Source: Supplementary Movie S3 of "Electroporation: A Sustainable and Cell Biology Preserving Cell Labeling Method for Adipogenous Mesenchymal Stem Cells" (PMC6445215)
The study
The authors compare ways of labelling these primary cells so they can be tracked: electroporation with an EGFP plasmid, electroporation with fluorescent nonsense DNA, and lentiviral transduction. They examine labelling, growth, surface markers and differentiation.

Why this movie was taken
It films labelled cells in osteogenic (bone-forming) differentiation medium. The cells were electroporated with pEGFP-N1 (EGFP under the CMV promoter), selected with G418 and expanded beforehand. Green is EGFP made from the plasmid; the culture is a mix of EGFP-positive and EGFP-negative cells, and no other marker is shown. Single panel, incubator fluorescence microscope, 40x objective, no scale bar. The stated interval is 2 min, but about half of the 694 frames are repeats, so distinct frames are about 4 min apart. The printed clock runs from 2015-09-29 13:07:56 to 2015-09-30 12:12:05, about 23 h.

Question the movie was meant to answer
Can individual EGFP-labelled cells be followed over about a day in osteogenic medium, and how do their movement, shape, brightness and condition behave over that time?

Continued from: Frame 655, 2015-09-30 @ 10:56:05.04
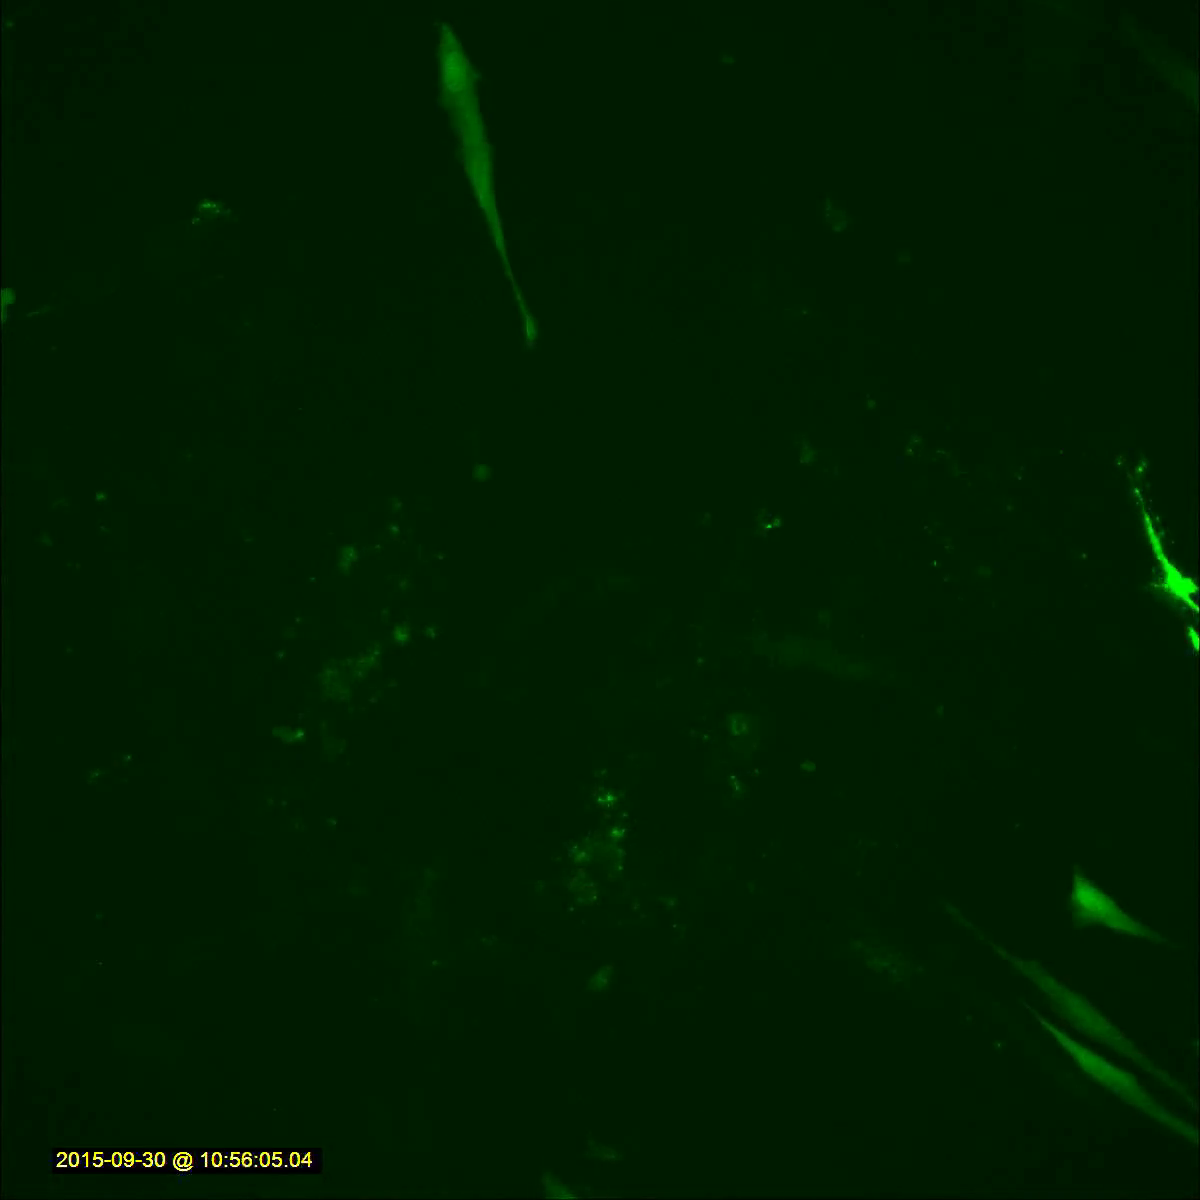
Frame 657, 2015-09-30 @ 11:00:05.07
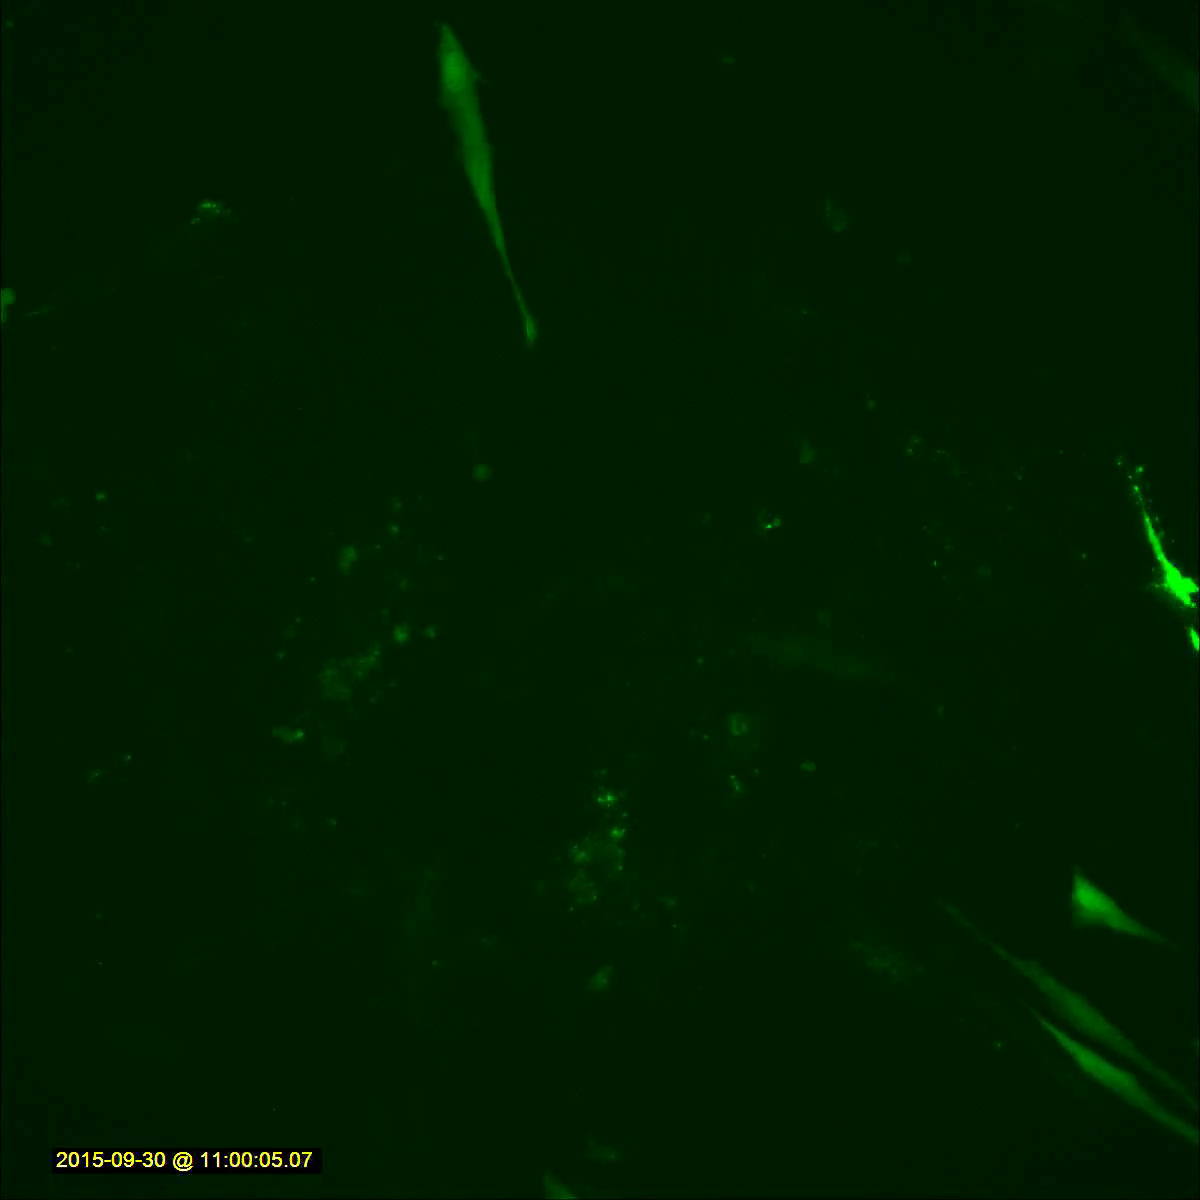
The very bright right-edge cell is losing another of its tethers. The thin strand that ran from its hub's lower side to the field edge no longer reaches the edge and now ends in a short, ragged stump merged with the hub. The strand has probably let go or snapped, and residual cortical tension has drawn its EGFP-filled cytoplasm back into the hub, which looks fuller on that side.

The arm near the hub stays thick, and its far end is now a row of separate beads leading to the unmoved tips. This extends the pearling seen earlier and suggests that little continuous cytoplasm still links the tips to the body, although a membrane thread too thin to detect could remain.

The hub and the isolated piece below still hold their EGFP, and no large blebs appear, so detachment is advancing ahead of any gross membrane rupture. The other spindles are essentially unchanged.

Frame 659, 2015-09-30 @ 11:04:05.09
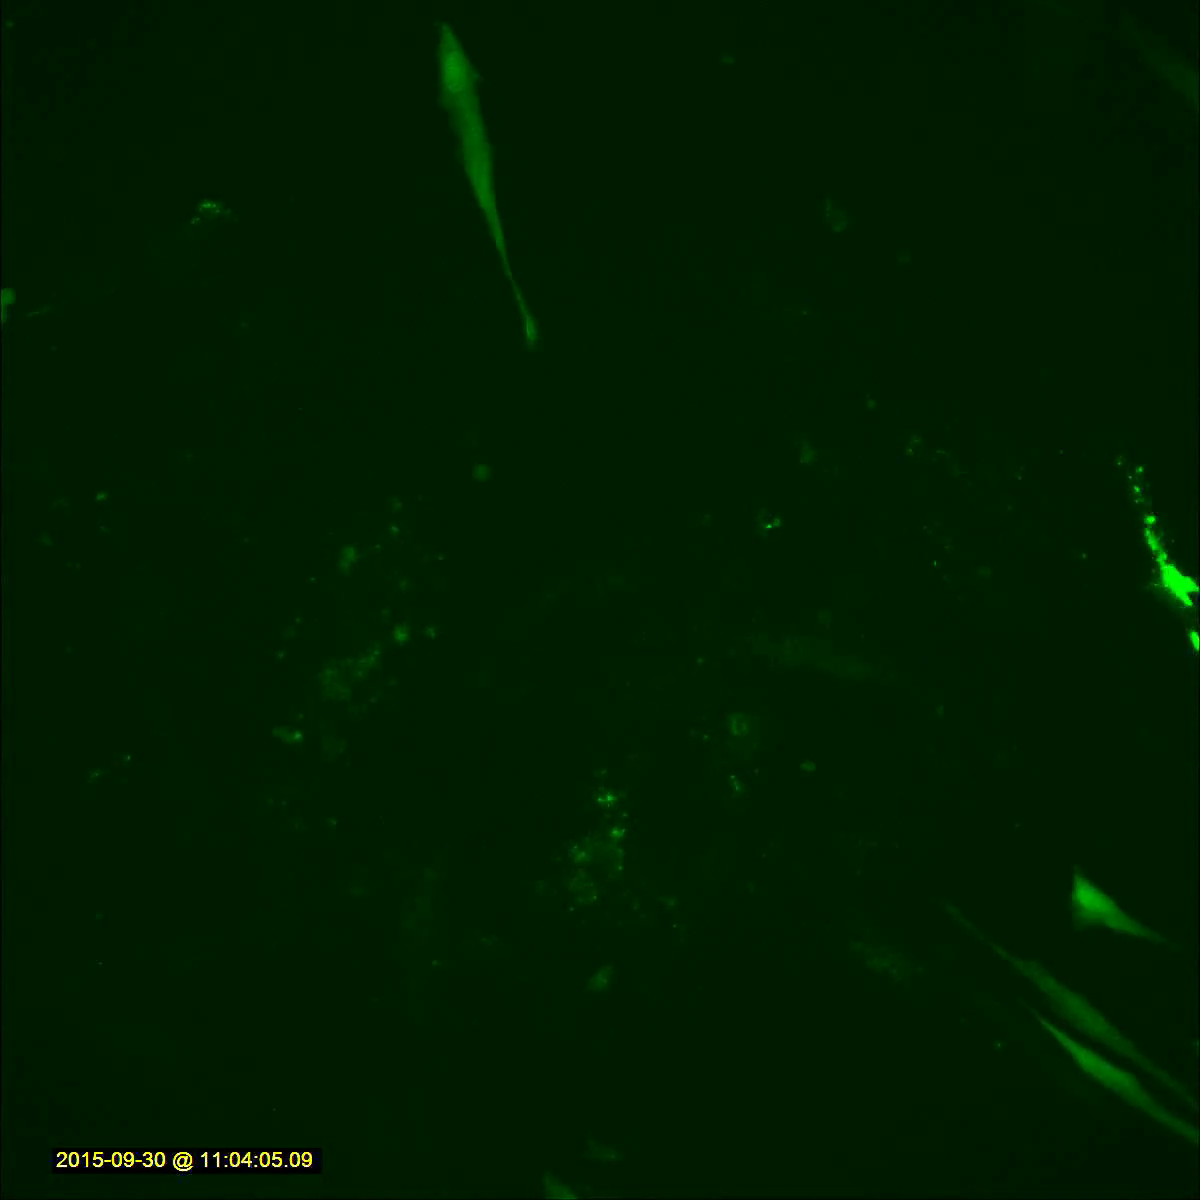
The very bright right-edge cell is now fragmenting along its arm. Within one 4-minute step, the thick, smooth stretch next to the hub turns into a chain of irregular lobes with constrictions between them, ending in a larger round bead. The break-up has thus spread from the tips almost back to the body. The arm's cortical actin and microtubules have probably failed, so tension and internal pressure pinch the tube into pearls or push its membrane out as blebs; the frames cannot separate these.

The lobes stay bright, so their membranes probably still hold EGFP, and the small beads toward the tips have barely moved. The arm is therefore breaking up in place rather than being pulled in. The refilling I noted at 10:52 now looks like a brief step before fragmentation, not a sign of recovery.

The hub stays compact and saturated, with its ragged stump now blunter, and gross rupture is still not evident. The other spindles are essentially unchanged.

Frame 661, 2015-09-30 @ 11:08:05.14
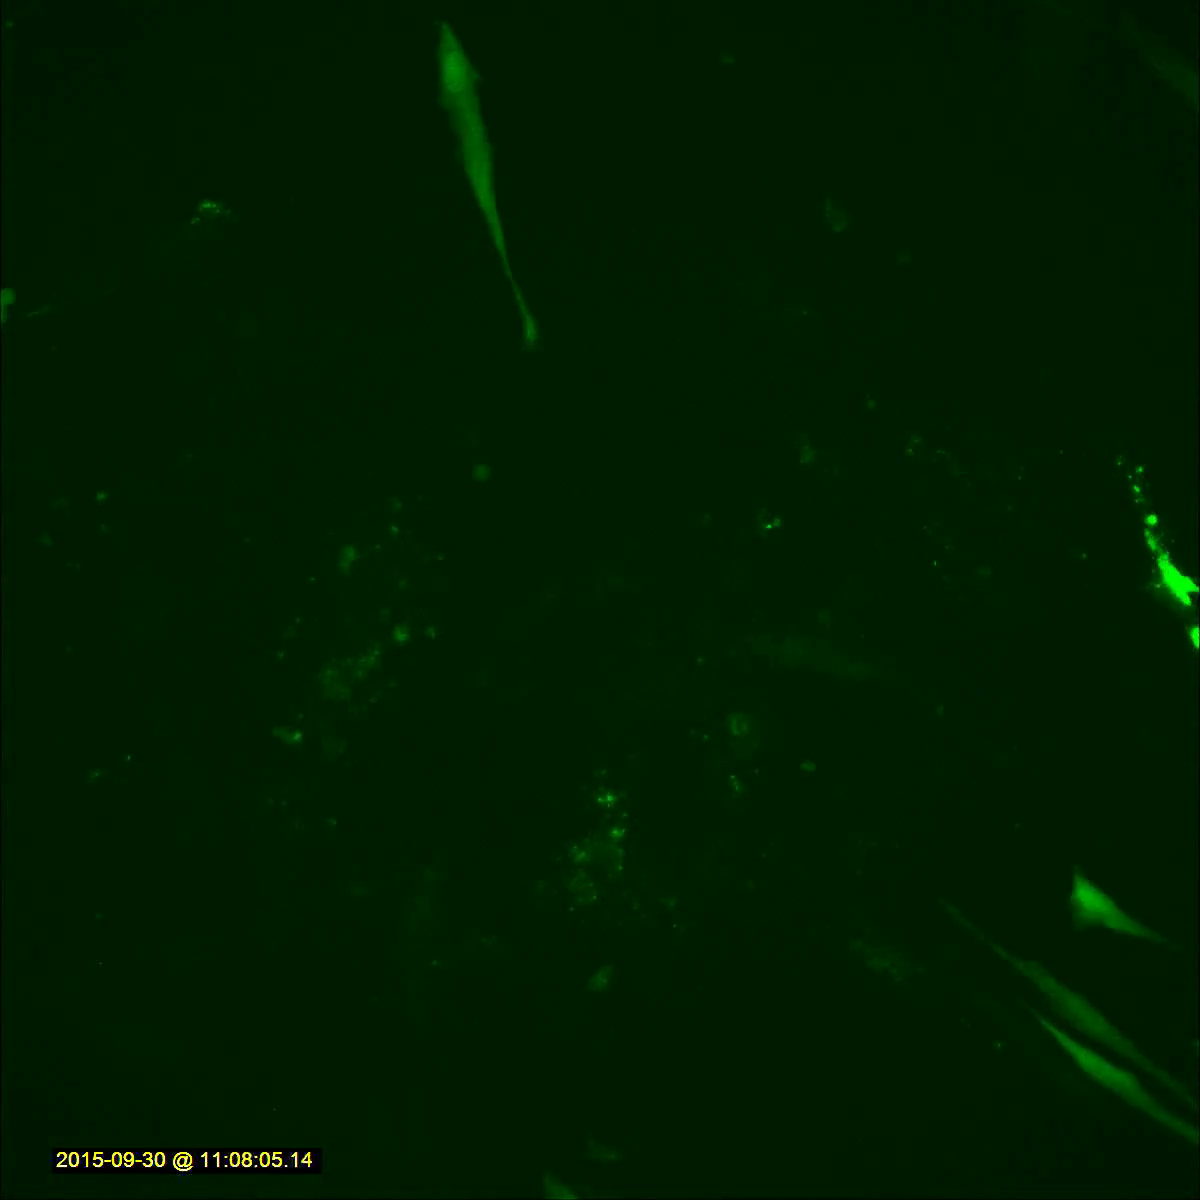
The very bright right-edge cell's arm is sorting itself into separate, rounded compartments. The bead at the arm's outer end swells into a smooth sphere with a clearer gap behind it, while the irregular lobes between it and the hub become thinner and dimmer. Some of their EGFP-filled cytoplasm has probably been squeezed outward into the sphere and some back toward the hub, whose upper end now extends a little farther into the arm's base. Surface tension acting on membrane with little cytoskeletal support would favour such rounding. Local leakage from the lobes could also dim them, but would not explain the larger sphere.

The isolated piece at the field edge also becomes wider and blunter, as if rounding or moving into view, so its link to the cell remains unknown. The small beads toward the tips stay put. The hub remains saturated, with no sign of gross rupture, and the other spindles are essentially unchanged.

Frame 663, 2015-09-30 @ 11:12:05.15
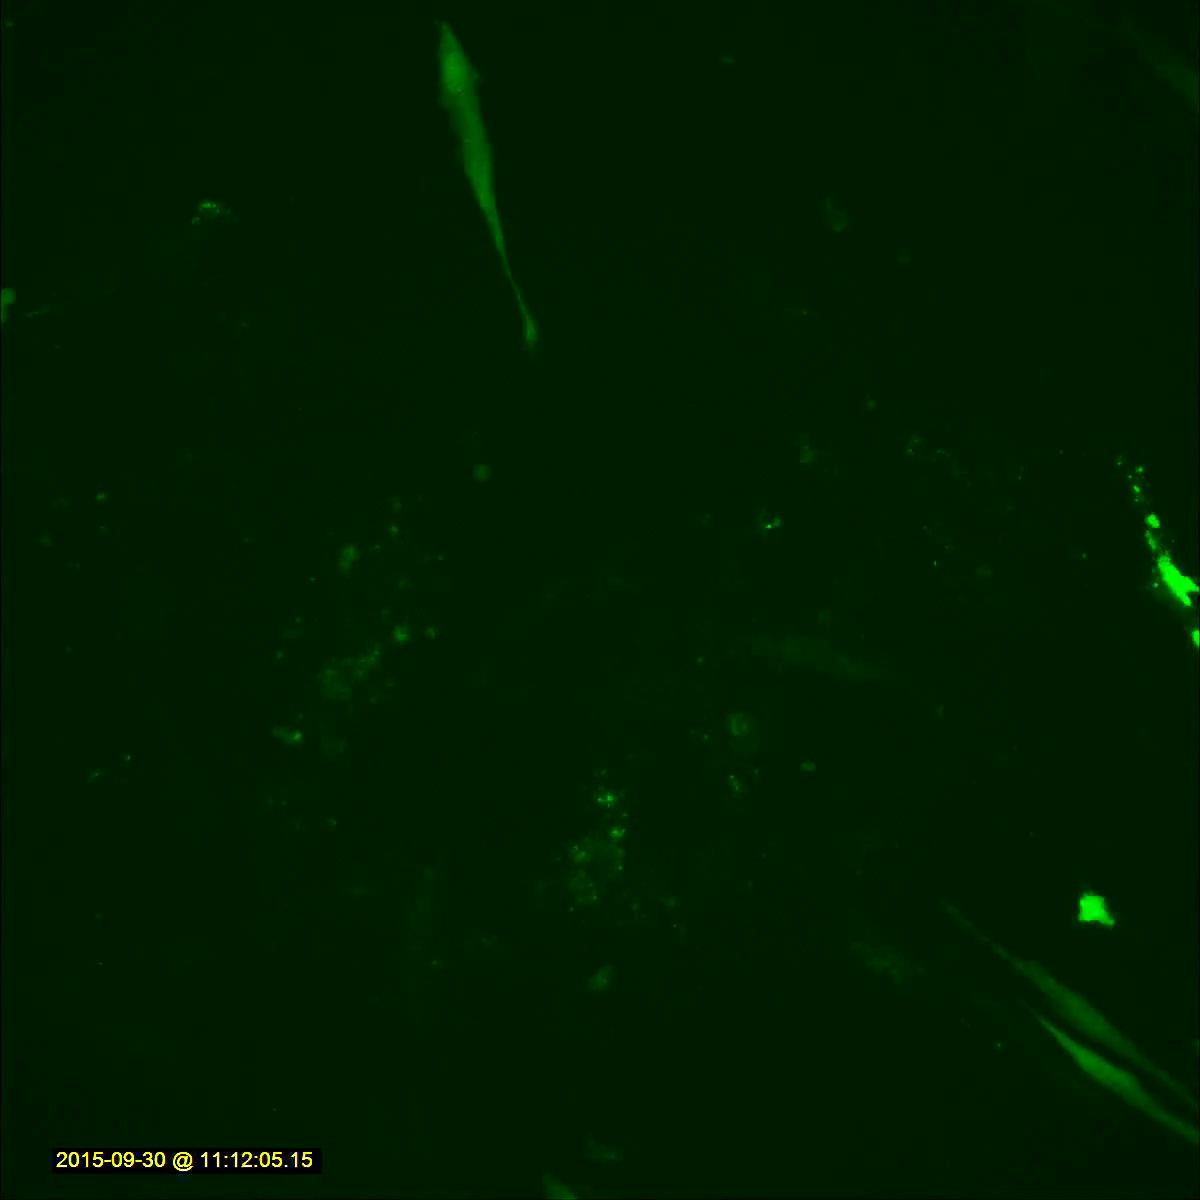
Another labelled cell now collapses, and very fast: the triangular cell above the lower-right pair of spindles goes from a smooth, spread body with a long tail to a compact, ragged block within one 4-minute step. The body stays where the broad end was, and only a short stump marks the tail, so the tail was probably pulled in as actomyosin contraction overcame its adhesions. EGFP rises from moderate to saturated, far too quickly for new expression. The same cytoplasm has probably been packed into a smaller, thicker body, which also implies that the membrane is still largely intact. Mitotic rounding is possible, but it usually takes longer, and the jagged outline resembles the contractions that preceded earlier deaths.

The right-edge cell's outer sphere becomes slightly two-lobed, so its compartments are still changing shape, while its hub remains saturated. The neighbouring spindles hold their shape and signal, so the new collapse is specific to one cell.

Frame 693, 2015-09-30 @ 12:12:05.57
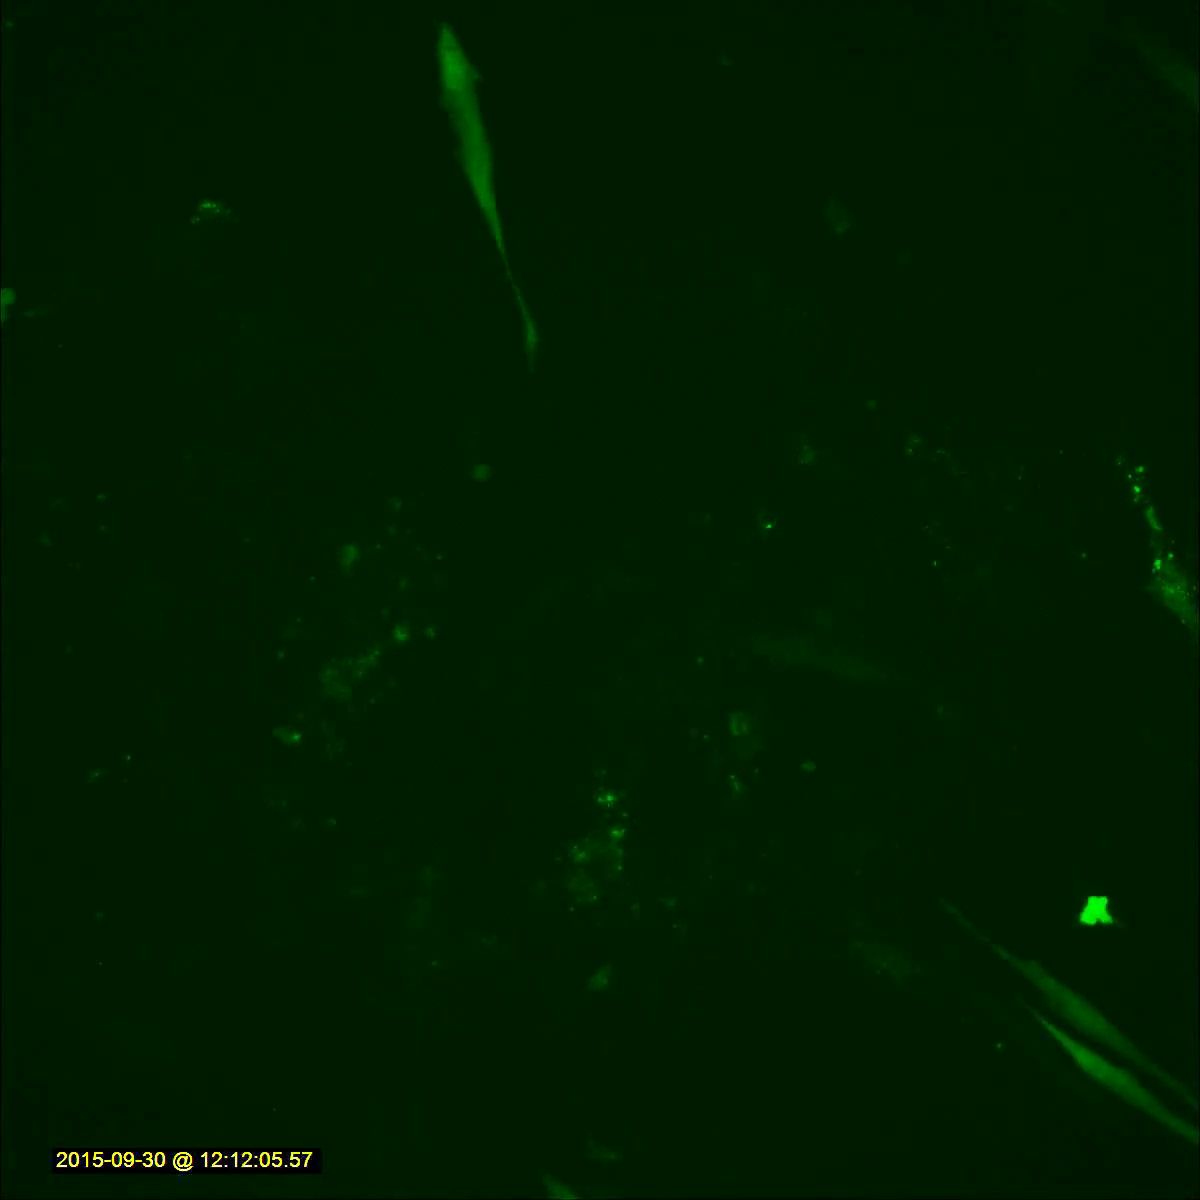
The very bright right-edge cell finally loses its soluble EGFP, so its contraction did end in death. Its compact hub balloons between 11:20 and 11:24, its bright area growing by about a third in one step, and rounds into an oval by 11:32. Its brightest core is already fading by then, the upper part dims visibly by 11:44, and the whole hub drains to a grainy patch by 12:12. Swelling just before the loss suggests that the cortex gave way and water entered, and the gradual drain over about 40 minutes fits a leaking membrane rather than a single burst; nearby spindles keep their signal. The largest arm bead holds its EGFP until about 11:56 and then empties too, while two small beads stay bright, so these are probably separately sealed compartments that fail at different times. The isolated edge piece is gone by 11:32, through rupture, merging with the hub or leaving view.

The collapsed triangular cell stays compact and saturated for the whole hour, settling into an angular, notched block, probably held by residual adhesions. It neither rounds nor divides, which weakens mitosis, and its membrane is probably intact, though its fate is unresolved.

The upper spindle extends its lower tip slightly, and the lower-right pair persists. Labelled cells could thus be followed for a day, but most died; without unlabelled or unilluminated controls, phototoxicity, medium and labelling stress cannot be separated.

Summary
Adipose-derived mesenchymal stem cells keep their spindle shape by balancing actomyosin tension against substrate adhesions, and soluble EGFP marks the cytoplasm as long as the membrane holds. Here that balance failed cell by cell. The vacuolated cell drew in, threw out a blunt branch at about 14:24 and fragmented by 15:47, and its neighbours blebbed and dimmed through the evening. Many other cells first contracted into compact, brighter bodies, often within 4 to 8 minutes, then became ragged or lobed, and finally lost EGFP, some abruptly and some over tens of minutes, probably through membrane rupture or leakage.

The giant cell stayed anchored until about 05:00, collapsed by 06:36 and was nearly empty by 08:00. The upper-left spindle partly recovered before dying at about 07:24. The right-edge cell contracted from 10:24, swelled at 11:24 and drained by 12:12. By then the upper spindle, still extending its lower process, and the lower-right pair remained spread and labelled. The former triangular cell at the lower right was compact and bright, its fate unresolved. No division was recognised.

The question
The movie answers this partly. Individual cells can be followed for 23 h: the upper spindle and lower-right pair are recognisable at 13:07, 23:40, 10:24 and 12:12, with stable enough signal and little net movement. Most other cells change shape by retracting or contracting, and their brightness often rises by packing before it falls: as the giant cell's centre brightened, its summed EGFP stayed level. Condition is poor, as the near-empty field at 10:24 shows compared with 13:07.

Tracking fails once cells rupture or leave view, and unlabelled cells cannot be assessed. In the paper's other movies, cells under selection stay spread and migrate for about 5 h without an obvious wave of loss, and cells in complete medium mostly keep their shape, though one has collapsed into ragged lobes. Those recordings are shorter and of other cultures, so they are not matched controls. Without markers or such controls, the movie cannot identify the mode of death, separate phototoxicity from medium or labelling stress, or show osteogenic differentiation.

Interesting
1. Retraction can reverse. The upper-left spindle was lumpy and beaded at 23:40, refilled a continuous process by 01:40, then collapsed by 06:36. Cells may pass through a reversible stress stage before commitment. In mouse fibroblasts, caspase-cleaved ROCK1 drives forceful contraction and blebbing during apoptosis (PMC8087448), but whether it acts here is unknown. Test with caspase and membrane-integrity reporters, ROCK or myosin inhibition, and graded light doses.

2. Dead-cell fragments can hold EGFP for hours. One sphere from the vacuolated cell was still bright at 23:40 while its touching partner had faded, and two small beads of the right-edge cell outlasted its hub. They are probably separately sealed compartments that leak at their own rates, so brightness overstates viability; moderately sure. Test with a membrane dye plus propidium iodide, and bleach one bead to check continuity.

3. Bright puncta persist from 13:07 to 12:12 in a patch without a clear cell body, and a few remain where the giant cell emptied. EGFP dims in acidic lysosomes, so some could be autofluorescent lipofuscin, perhaps with senescence, or EGFP-bearing debris taken up by unlabelled cells. This is speculative. Test with spectral imaging, lysosomal dye, senescence staining and unlabelled controls.

